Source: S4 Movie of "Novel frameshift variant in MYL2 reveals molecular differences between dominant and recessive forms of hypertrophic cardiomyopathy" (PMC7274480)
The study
The authors found a frameshift variant (MYL2-fs) in the gene for myosin regulatory light chain in an infant with hypertrophic cardiomyopathy. They test human MYL2 versions in cultured cells and in Drosophila hearts in which the fly counterpart, Mlc2, is knocked down by RNAi.

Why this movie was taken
It is one of five movies of third-instar larval hearts: control RNAi, Mlc2 knockdown, and knockdown plus human wild-type, frameshift or G162R MYL2. This one is knockdown plus MYL2-fs (Hand-GAL4 > UAS-Mlc2 RNAi, UAS-MYL2-fs), raised at 29°C. Red is the membrane reporter CD8-mCherry, driven by Hand-GAL4 in heart muscle cells and in the pericardial cells beside the heart. The crawling larva was stuck on double-sided tape, dorsal side to the camera; the paper follows the heart between the A7 and A8 denticle belts. Single panel, no labels. Recordings lasted 15 s each; frame interval, scale and orientation of this file are not stated.

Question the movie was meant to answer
How does the heart tube move, and how much does its width change with each beat, when MYL2-fs is expressed in an Mlc2-knockdown heart?

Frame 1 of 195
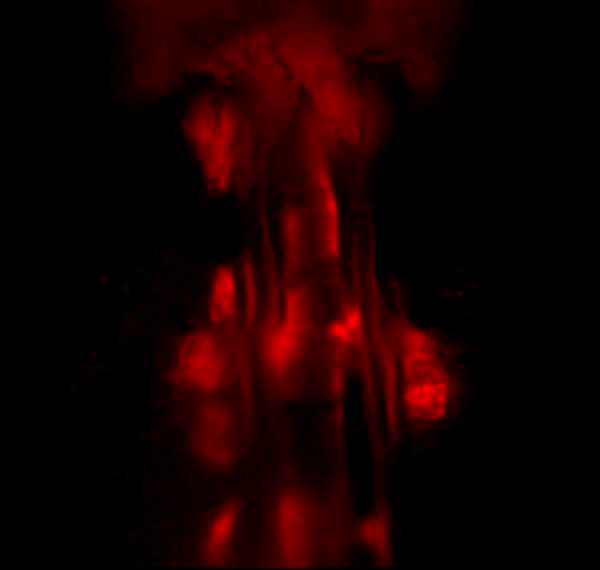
The larval heart is a thin muscular tube beneath the dorsal midline, with walls formed by paired cardiomyocytes facing each other across a blood-filled lumen. In a normal beat, calcium lets myosin pull on actin in their mostly circumferential myofibrils. The walls move inward and expel hemolymph, then elastic attachments and the alary muscles help reopen the tube. Pericardial nephrocytes beside it filter hemolymph and do not drive the beat.

Mlc2 wraps and stiffens the myosin lever arm, so its loss should weaken force and disturb myofibril assembly. Here human MYL2-fs is supplied in its place, and the test is whether the walls still move far enough to change tube width.

CD8-mCherry outlines membranes, not myosin, so it reports wall position. Two lengthwise, discontinuous bands flank a dimmer central space, probably the heart walls around an open lumen. The large, grainy cells farther out are probably nephrocytes; the thin strands between are harder to assign. The tube looks wide, but one frame cannot separate normal relaxation from a dilated heart that barely contracts. Patchy walls may reflect focus or uneven expression, so they are not evidence of muscle damage.

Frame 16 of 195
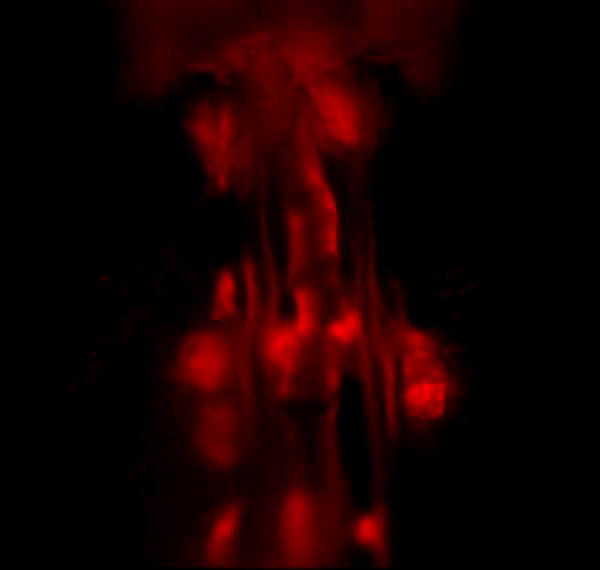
The heart is beating: cardiomyocytes still produce enough force to pull the tube inward repeatedly, so this Mlc2-knockdown, MYL2-fs heart is not arrested. One wall swings toward the midline, opening a dark gap along its outer side, then returns: it is drawn in at frames 3, 7, 11 and 16 and out at 5, 9 and 13, so beats recur every four to five frames. The opposite wall moves less, except farther along, where it also draws inward at frame 16. The nephrocytes beside the mobile wall shift slightly toward it in systole while those opposite barely move, which argues against whole-larva movement and suggests tugging through attachments.

The recoil at frames 9 and 13 probably reflects myosin detaching as calcium falls, while stretched attachments reopen the lumen. Frame 1 therefore caught a partly relaxed tube. Narrowing is partial and uneven, and the central space remains. That could mean weak shortening, but tilt or focus could hide one wall's motion, and rescue can be judged only against the knockdown and wild-type MYL2 hearts.

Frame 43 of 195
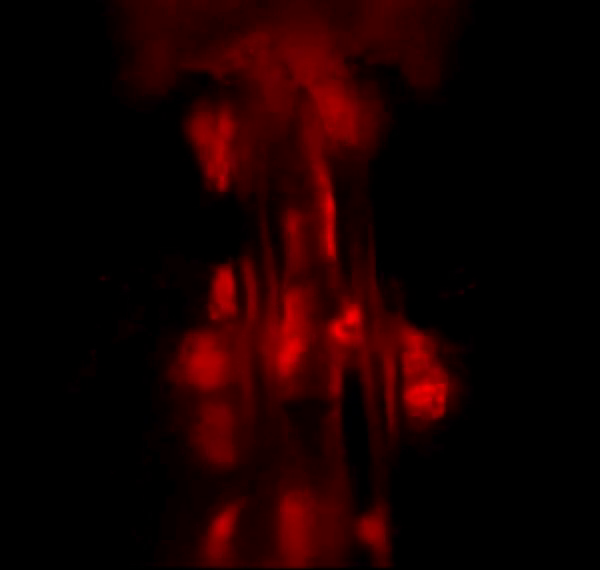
The heart keeps beating between the same inner and outer positions, so the cardiomyocytes' force and the tube's recoil are both holding up. Midway along the visible tube, one wall is drawn toward the midline at frames 16, 25, 29 and 34, and lies back out at frames 21, 39 and 43, closing the gap beside it. The small bright cell on the opposite side moves slightly inward and looks squeezed in systole, then opens into a ring of membrane in diastole, so this level truly narrows.

In the adjoining narrower stretch, both walls shift the same way and one bows outward, with little change in spacing. Those cells are probably being pulled sideways by their stronger-moving neighbours, so wall displacement alone would overstate pumping there. Uneven force under MYL2-fs could explain this, but so could tilt or normal attachments.

The run from 25 to 34 is not one prolonged contraction: the wall is nearly out at 27 and mostly out at 30, then in again at 33. Further full contractions come near 37 and 41, about four frames apart, so pacing looks regular and the muscle lets go between beats.

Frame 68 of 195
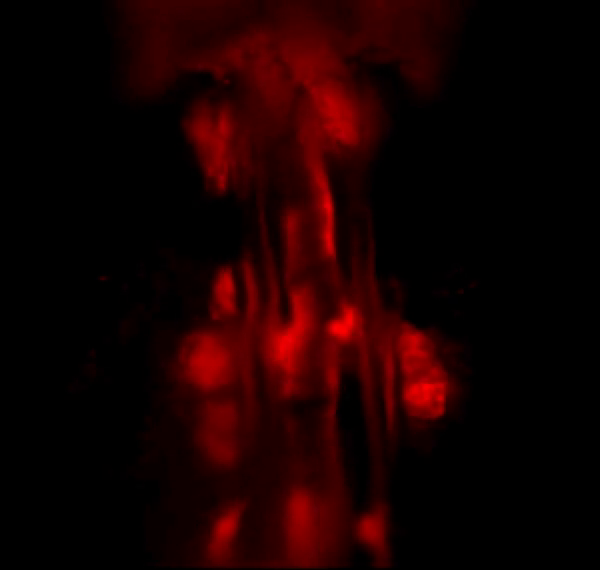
The cardiomyocytes keep contracting and recoiling, but their shortening bends the wall rather than closing the tube evenly. From the relaxed state at frame 43, the mid-tube wall is fully in at 46, already easing back at 47, out by 51 and fully in again at 55. Contractions follow near 59, 63 and 67, with the wall out at 57 and 66. Positions such as 47 and 68, one frame after a peak, are therefore phases of an ordinary beat rather than weak beats.

At 55 and 64 one part of this wall swings toward the midline while the bright part just beyond bulges slightly the other way, making a hook. That could be a fold at an ostium, one of the inflow valves found in the larval heart [PMC5044875]; a weaker segment pushed outward by pressure, or one held by an attachment, is also possible. The bright cell opposite compacts again, supporting real narrowing here, and the opposite wall farther along is drawn inward with the hook. In the narrower stretch, spacing still hardly changes, consistent with passive pulling. The lumen-like space never closes.

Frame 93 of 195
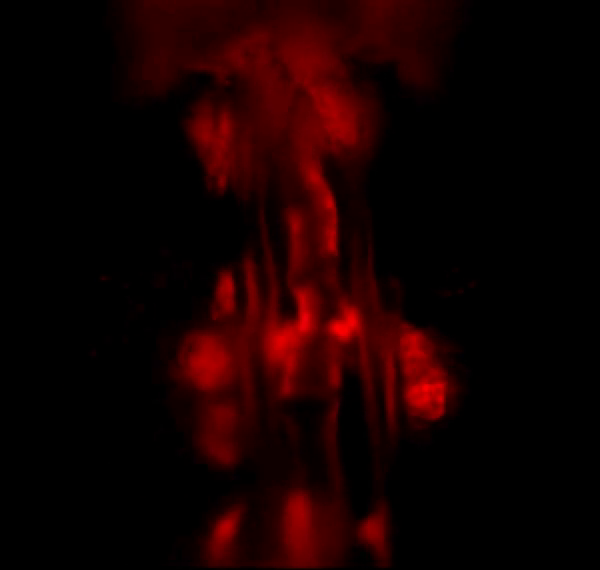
The cardiomyocytes keep driving the tube into much the same systolic shape, so contraction is repeatable as well as uneven. The mid-tube wall is hooked inward at frames 72 and 76, with a full relaxation between them at 74. It lies mostly out at 81, is well in again at 84 and 85, out at 87, and hooked at 89 and 93, one beat apart. The bright cell opposite opens at 81 and compacts when the wall comes in. The hook returning in the same place on each beat favours a fixed local fold or restraint.

In the narrower stretch, as the middle of one wall bows outward, the same wall's far end, near the large nephrocytes, swings toward the midline. This S-shape suggests some local shortening there, though stronger-moving neighbours could also bend the wall. Beyond the mid-tube, thin walls border a darker gap at 93, perhaps as the tube's roof leaves focus. Even in systole, a lumen-like space remains, so emptying is probably incomplete.

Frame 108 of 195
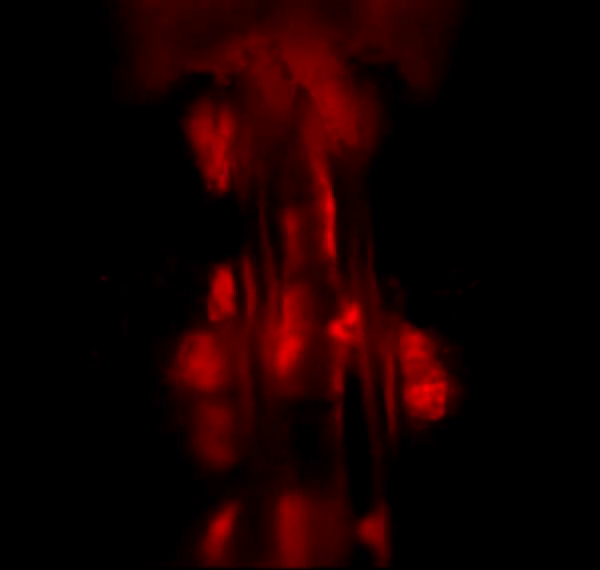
The cardiomyocytes complete whole contraction-relaxation cycles here, and quickly: the mid-tube wall is hooked inward at frame 93, back out at 95 and hooked again by 98. The next hooked state, at 101, belongs to another beat. The wall lies back out at 103 and 104, starts inward at 105, is hooked at 106 and is nearly out again by 107 and 108, so 105 is the start of a full beat rather than a weak one. The step from 106 to 107 shows most of a relaxation in one frame, so myosin still releases readily and elastic recoil is effective; nothing here points to a heart stuck in contraction.

Beyond the hook, the dark central space is narrower at 93 and 98 and broader at 95 and 108, supporting real width change there, although focus may contribute.

The nephrocytes beside the more mobile wall shift toward it in systole and outward in diastole, while those opposite hardly move. They are probably tugged through connective tissue, arguing further against whole-larva movement.

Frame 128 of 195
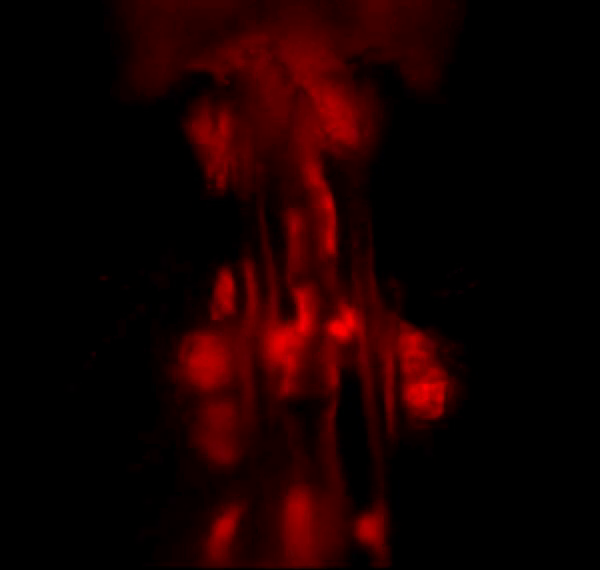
The cardiomyocytes run through several full beats, so pumping persists without sign of failing force. The mid-tube wall lies out at frames 108 and 111, is hooked inward at 115 and fully out one frame later at 116, so most of a relaxation fits into a single frame. At 118 it is on its way in again, reaching the hook at 119, and it is out by 121. A further contraction peaks near 123 before the wall is out at 125 and hooked at 128. The partly bent wall at 118 is therefore the rising phase of a new beat. The bulge beside the hook is already full size then, which suggests that segment is pushed or pulled outward early, as its neighbours begin to shorten.

Beyond the hook, the opposite wall also moves inward by 128, widening the dark gap outside it, while the darker space between the walls shrinks to a wedge. Circumferential shortening therefore probably narrows the tube from both sides here. Yet a space remains, so ejection still looks incomplete, within the limits of this focal plane.

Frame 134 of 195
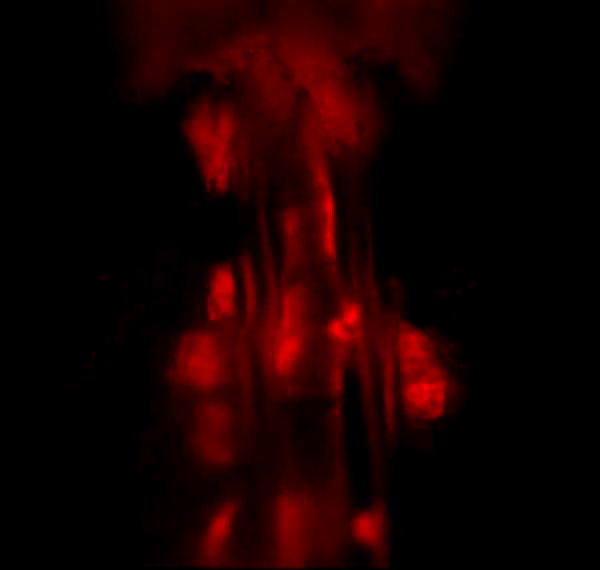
The cardiomyocytes finish one beat, make another and release it. The mid-tube wall is hooked inward at frame 128 and mostly out at 129, then hooked again at 132, mostly out at 133 and fully out at 134. Frames 130, 131 and 132 show a single picture held three times, as happens every tenth frame, so they are no evidence of a sustained contraction. The resemblance of 128 and 129 to 132 and 133 is what two regular beats about four frames apart should look like. Each quick release followed by a smaller settling step fits calcium falling, myosin detaching and stretched attachments finishing the recoil.

Beyond the hook, both walls move outward by 134. The dark central space broadens and the gap outside the opposite wall narrows, so the tube widens from both sides here. At 129 this opposite wall is still largely drawn in although the mid-tube wall is already nearly out, so relaxation reaches this level slightly later. The bright cell opposite the hook opens, and the nephrocytes beside the more mobile wall shift outward with it.

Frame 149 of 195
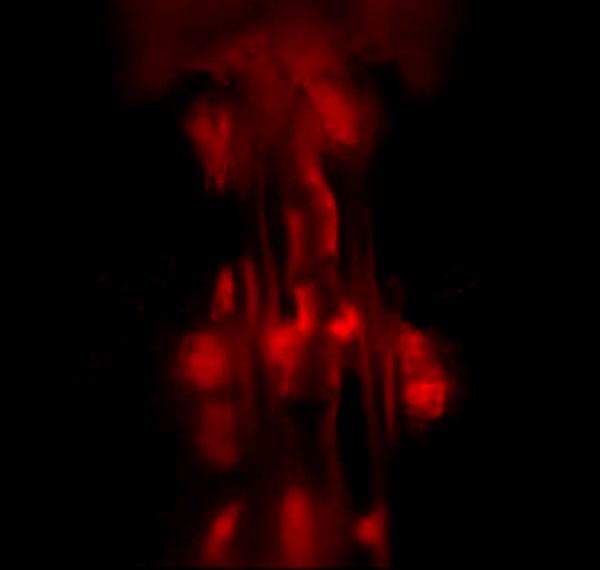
The cardiomyocytes keep cycling between rest and contraction, and the visible excursion shows no sign of fading. The mid-tube wall is out at frame 134, hooked inward at 136 and 137, out again at 139 and 141, part-way in at 144, well in at 145, out at 147 and fully hooked at 149. Frame 144 is the rising phase of the beat that follows at 145, caught while myosin was building force, not a weaker beat. The long rest from 139 to 143 is probably only apparent: one picture fills 140 to 142, and a beat at the usual spacing would fall in that gap.

By 149, both walls just beyond the hook have come inward and the dark space between them has tapered, with the bright cell compacted, so local narrowing recurs. At the far end of the visible tube, however, the wall and the cells flanking it shift the same way, even away from the midline on one side. That stretch is probably being tugged sideways, so its displacement should not be counted as constriction. The central space still stays open.

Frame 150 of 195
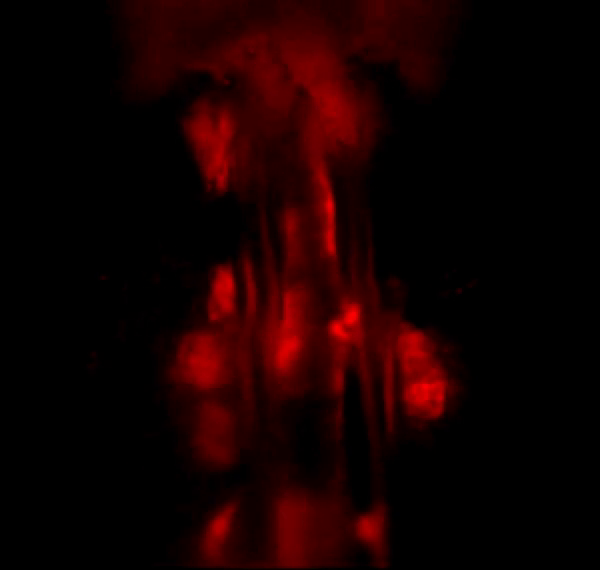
The cardiomyocytes have released their contraction between these two frames, so relaxation remains effective with MYL2-fs present. The hooked mid-tube wall straightens and moves back to its resting position; the thin slit left beside it is there in other relaxed frames too. The bright cell opposite opens, and the nephrocytes next to the mobile wall move outward with it. The speed is less certain than it looks, because every tenth picture stands in for lost ones and, judged by the regular beat, this one probably falls up to two frames late. The single-frame releases from 115 to 116 and after 132 are safer evidence of rapid myosin detachment, with stretched attachments supplying the recoil.

Just beyond the hook, the dark space broadens as both walls move outward, so the tube reopens from both sides. In the narrower stretch, the S-shaped wall straightens: its bowed middle moves inward and its far end outward. Its partner shifts the same way as that middle, so spacing there changes little. Much of this stretch's motion is therefore probably bending and unbending under its neighbours' pull.

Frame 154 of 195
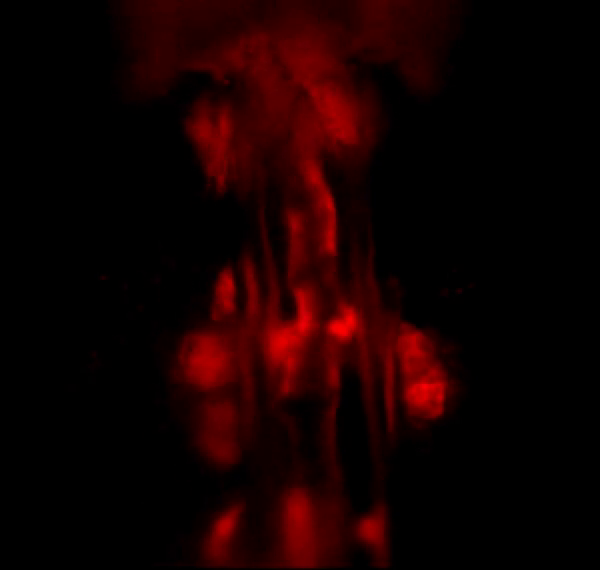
The cardiomyocytes contract again soon after relaxing, and this time the force is caught still building. The mid-tube wall is out at frame 150, about two-thirds of the way in at 153 and fully hooked at 154, while the bright cell opposite compacts. The larger displacement comes first and a smaller one follows, as would be expected if calcium activates myosin until stretched attachments increasingly oppose further shortening, although two samples of the rise cannot establish its shape.

Beyond the hook, the opposite wall also draws inward, widening the gap outside it and shrinking the dark central space. The nephrocytes beside the mobile wall follow it; those opposite stay nearly still. All these regions have already moved by 153, so excitation probably spreads quickly between cardiomyocytes, but one beat at this sampling cannot show a direction of conduction.

In the narrower stretch, one wall shifts inward while its partner's middle hardly moves and its far end swings toward it, so spacing there falls slightly. Some local shortening is therefore likely alongside the bending. The mid-tube lumen still stays open.

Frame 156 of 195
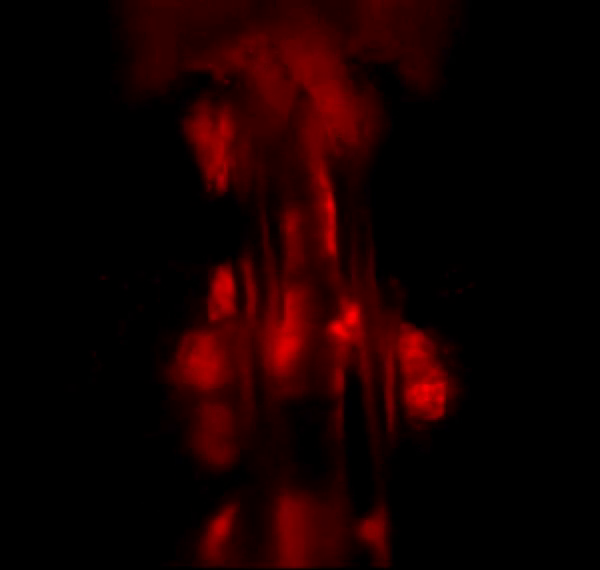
The cardiomyocytes let go of the contraction that peaked at frame 154, again releasing faster at first and then settling. The hooked mid-tube wall straightens and moves outward by 155, then eases out further to its resting position by 156, while the bright cell opposite spreads apart. This fits myosin detaching as calcium falls, with stretched attachments supplying the recoil.

Beyond the hook, the opposite wall is still drawn in at 155 and moves outward only by 156, when the dark central space is wide again. Relaxation therefore reaches this level slightly later than the mid-tube, before the tube refills from both sides. The bright part that bulged outside the hook does the reverse of its neighbour: it returns toward the midline and lengthens into line with the wall, as a fold or yielding segment would when unbent.

In the narrower stretch, one wall shifts outward and its partner's far end swings back, and by 156 spacing has risen slightly. This reverses the narrowing at 154 and supports modest local shortening there, although bending still contributes.

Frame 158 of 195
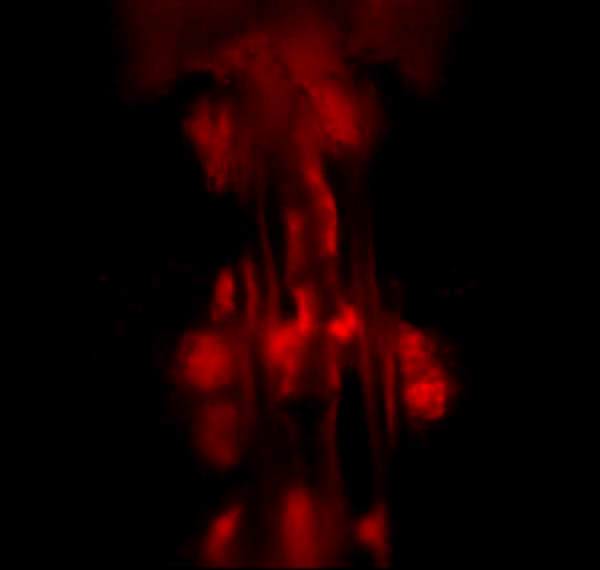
The cardiomyocytes fire again after one frame at rest, and here the upstroke is caught from its start. The mid-tube wall makes about three-quarters of its inward swing by frame 157, re-forming the hook, and completes it by 158, while the bright cell opposite compacts. This fits the fast-then-slow rise suggested at 154: calcium probably recruits myosin quickly, then stretched attachments resist further shortening. At this sampling, contraction and release each take about one to two frames, so this heart shows no obvious sluggishness in either direction.

The wall had returned to its resting position at 156, so filling was not visibly cut short, and the peaks at 154 and 158 keep the usual spacing of about four frames. Beyond the hook, both walls come inward and the dark space tapers to a wedge without closing. In the narrower stretch, the bend returns and the walls converge mainly at its far end. All these regions move by 157, consistent with rapidly spreading excitation.

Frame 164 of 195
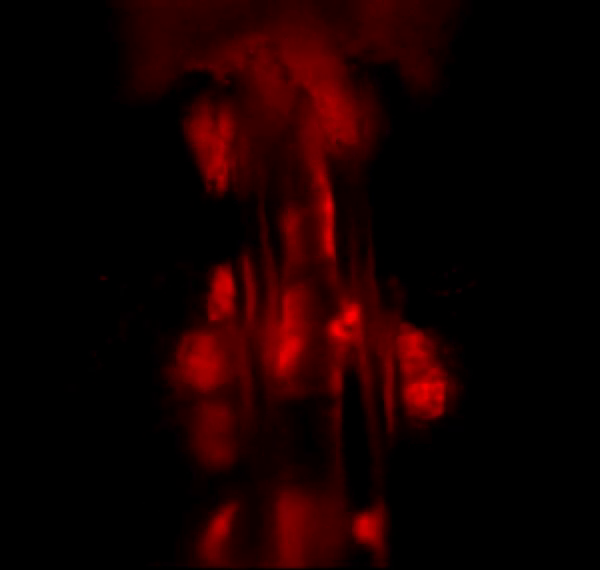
The cardiomyocytes let go of one beat, make another and release it abruptly. The mid-tube wall is mostly out at frame 159, hooked again by 162 and still hooked at 163, and straight by 164, so most of the relaxation happens in a single frame. Frames 160, 161 and 162 repeat one picture; the contraction is therefore seen at only two moments, 162 and 163, probably either side of its peak, and need not have been held. The drop by 164 fits myosin detaching as calcium falls, with elastic recoil reopening the tube. The bright cell opposite opens into a ring, and the nephrocytes beside the mobile wall move outward. Beyond the hook, both walls part and the central space changes from a wedge to a broad gap. In the narrower stretch, both walls shift the same way, so displacement there still exceeds width change.

Frame 159 is an ordinary relaxation between two beats spaced like the others, so contraction and release keep the quick, regular pattern seen since the start.

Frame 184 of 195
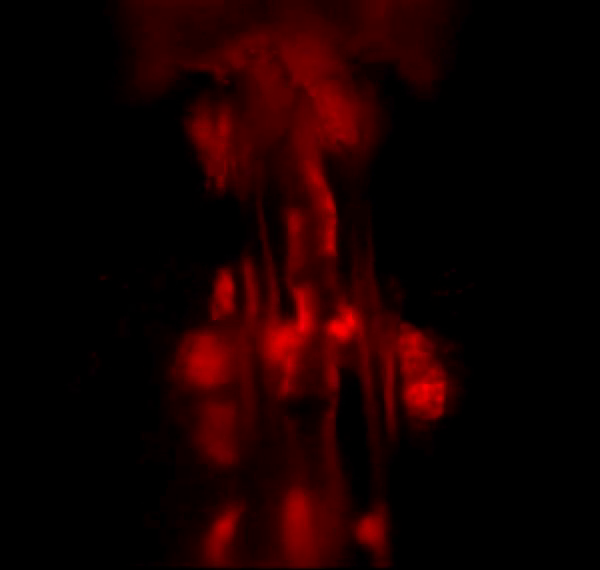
The cardiomyocytes keep contracting and relaxing, with peak excursion undiminished late in the recording, so fatigue is not evident. The mid-tube wall is hooked inward at frame 167, out at 171, partly hooked at 174, out at 177 and 181, and deeply hooked at 184. Frame 174 is the rising phase of a full beat that is hooked inward at 175, so weaker beats need not be invoked.

The bright part beside the hook bulges away from the midline by 184, and it is already just as far out at 174, when the neighbouring wall is only half-way in. The bulge thus forms early in contraction. This favours a fold, or a weaker segment pushed out by rising pressure or pulled by its neighbours, over a simple tether; a change in focal level could contribute.

Beyond the hook, both walls come inward and the dark space shrinks to a small wedge, so real narrowing recurs. In the narrower stretch, the S-bend returns with little change in mid-level spacing, consistent mainly with bending. The mid-tube lumen still does not close.

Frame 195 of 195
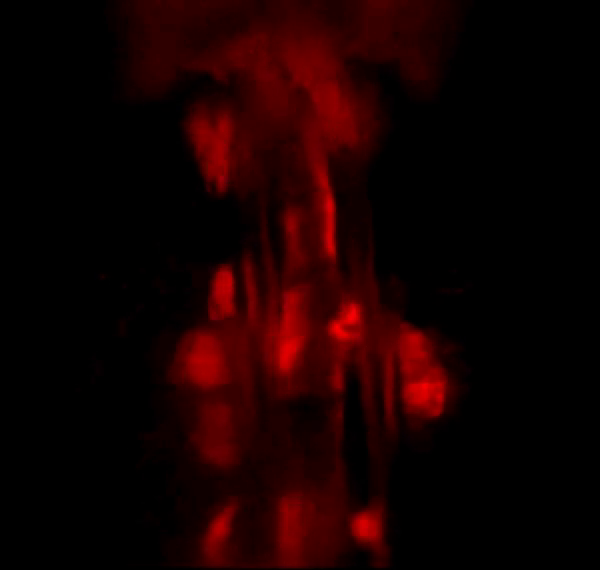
The cardiomyocytes finish the recording still contracting and recoiling, so this Mlc2-knockdown heart with MYL2-fs keeps its beat to the end. The mid-tube wall is out at frame 186, hooked inward at 188, mostly eased back at 189, hooked at 191 and 193, and out again at 195. Frame 189 is the release of the beat at 188. Over the whole recording beats recur regularly every 4.3 frames, about 45 in all; if the file spans 15 s, the heart beats roughly three times a second.

Averaged over all beats, the narrower stretch and mid-tube move first and the wide stretch beyond the hook follows about a tenth of a cycle later, so contraction probably travels that way along the tube.

The segment beside the hook bulges outward whenever the wall is drawn in, then lengthens back into line at 186 and 195. This coupling to the beat makes a slow focus change unlikely and favours a fold or a segment that yields under its neighbours' pull.

By 195 the bright cell opposite has opened into a ring and the tube has widened again at mid-tube. The narrower stretch mostly unbends. MYL2-fs therefore accompanies real but uneven, probably incomplete constriction; whether that is rescue needs the knockdown and wild-type MYL2 hearts.

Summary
The larval heart is a tube of paired cardiomyocytes: calcium triggers myosin to pull the walls inward, and stretched attachments probably reopen it. With Mlc2 knocked down and MYL2-fs supplied, this heart beat throughout all 195 frames, without visible loss of excursion. Beats were regular, one every 4.3 frames and about 45 in all. If the file spans the full 15 s, that is about three beats per second and one frame is roughly 0.08 s. Every tenth picture is held for three frames (130–132, 160–162), so apparent long contractions and rests there are not real.

The tube was mostly relaxed at frame 1. In systole (93, 149, 184) one mid-tube wall hooked toward the midline and the bright cell opposite compacted; just beyond, both walls came inward. In diastole (156, 195) the wall straightened and that cell opened into a ring; beyond the hook the central space broadened (156). Most of a relaxation could fit into one frame (115–116, 163–164). The adjoining narrower stretch mainly bent. Averaged over beats, the narrower stretch and mid-tube moved about a tenth of a cycle before the wide stretch beyond the hook, so contraction probably travels that way. Nephrocytes beside the mobile wall followed it passively; those opposite hardly moved.

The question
The movie answers this partly. The tube moves rhythmically but unevenly. At mid-tube, one wall does most of the work, and the distance from it to the bright cell opposite falls by about 29% between averaged diastole and systole. Just beyond, both walls converge (149, 184) and part again (156), and the width falls by about 20–30% depending on level. In the narrower stretch, both walls shift together and width changes by only a few percent. The lumen never visibly closes.

In the study's control movie, wall spacing in the wide tube falls by a little over half, so constriction here looks clearly smaller, though the control lumen does not fully close either. Without a scale, with focus and tilt uncertain, and with the cell opposite only a stand-in for the wall, this is no precise fractional shortening. One larva per genotype, seen at different levels and tilts, cannot show whether MYL2-fs rescues function; that needs matched measurements in many knockdown and wild-type MYL2 hearts.

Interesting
1. The hooked wall and the bright cell face each other at one level and deform with every beat (93, 149, 184), and the bulge beside the hook forms early in contraction (118, 174). They could be paired ostia, the inflow valves of the larval heart [PMC5044875], closing in systole. Paired, slanted wall folds are also visible in the study's G162R movie. Confidence is moderate to low, since the bright cell could be pericardial and the bulge a weak segment. An ostial marker such as svp, with optical sections, would test this.

2. The narrower stretch bends into an S with little constriction (93, against 156), although its motion comes early in the beat. Its cardiomyocytes may be weaker or differently specialised, or pulled by neighbours. The bending is clear, the cause uncertain. Myofibril staining, calcium imaging and the same region in control hearts would separate these.

3. Wall and nephrocyte movement is lopsided. The control heart, as filmed, also moves more on one side, so tilt or unequal attachments may explain it as well as uneven knockdown or transgene expression. Staining Mlc2 and MYL2 in individual cells, imaging several rotated larvae, and cutting alary muscles on one side would help.

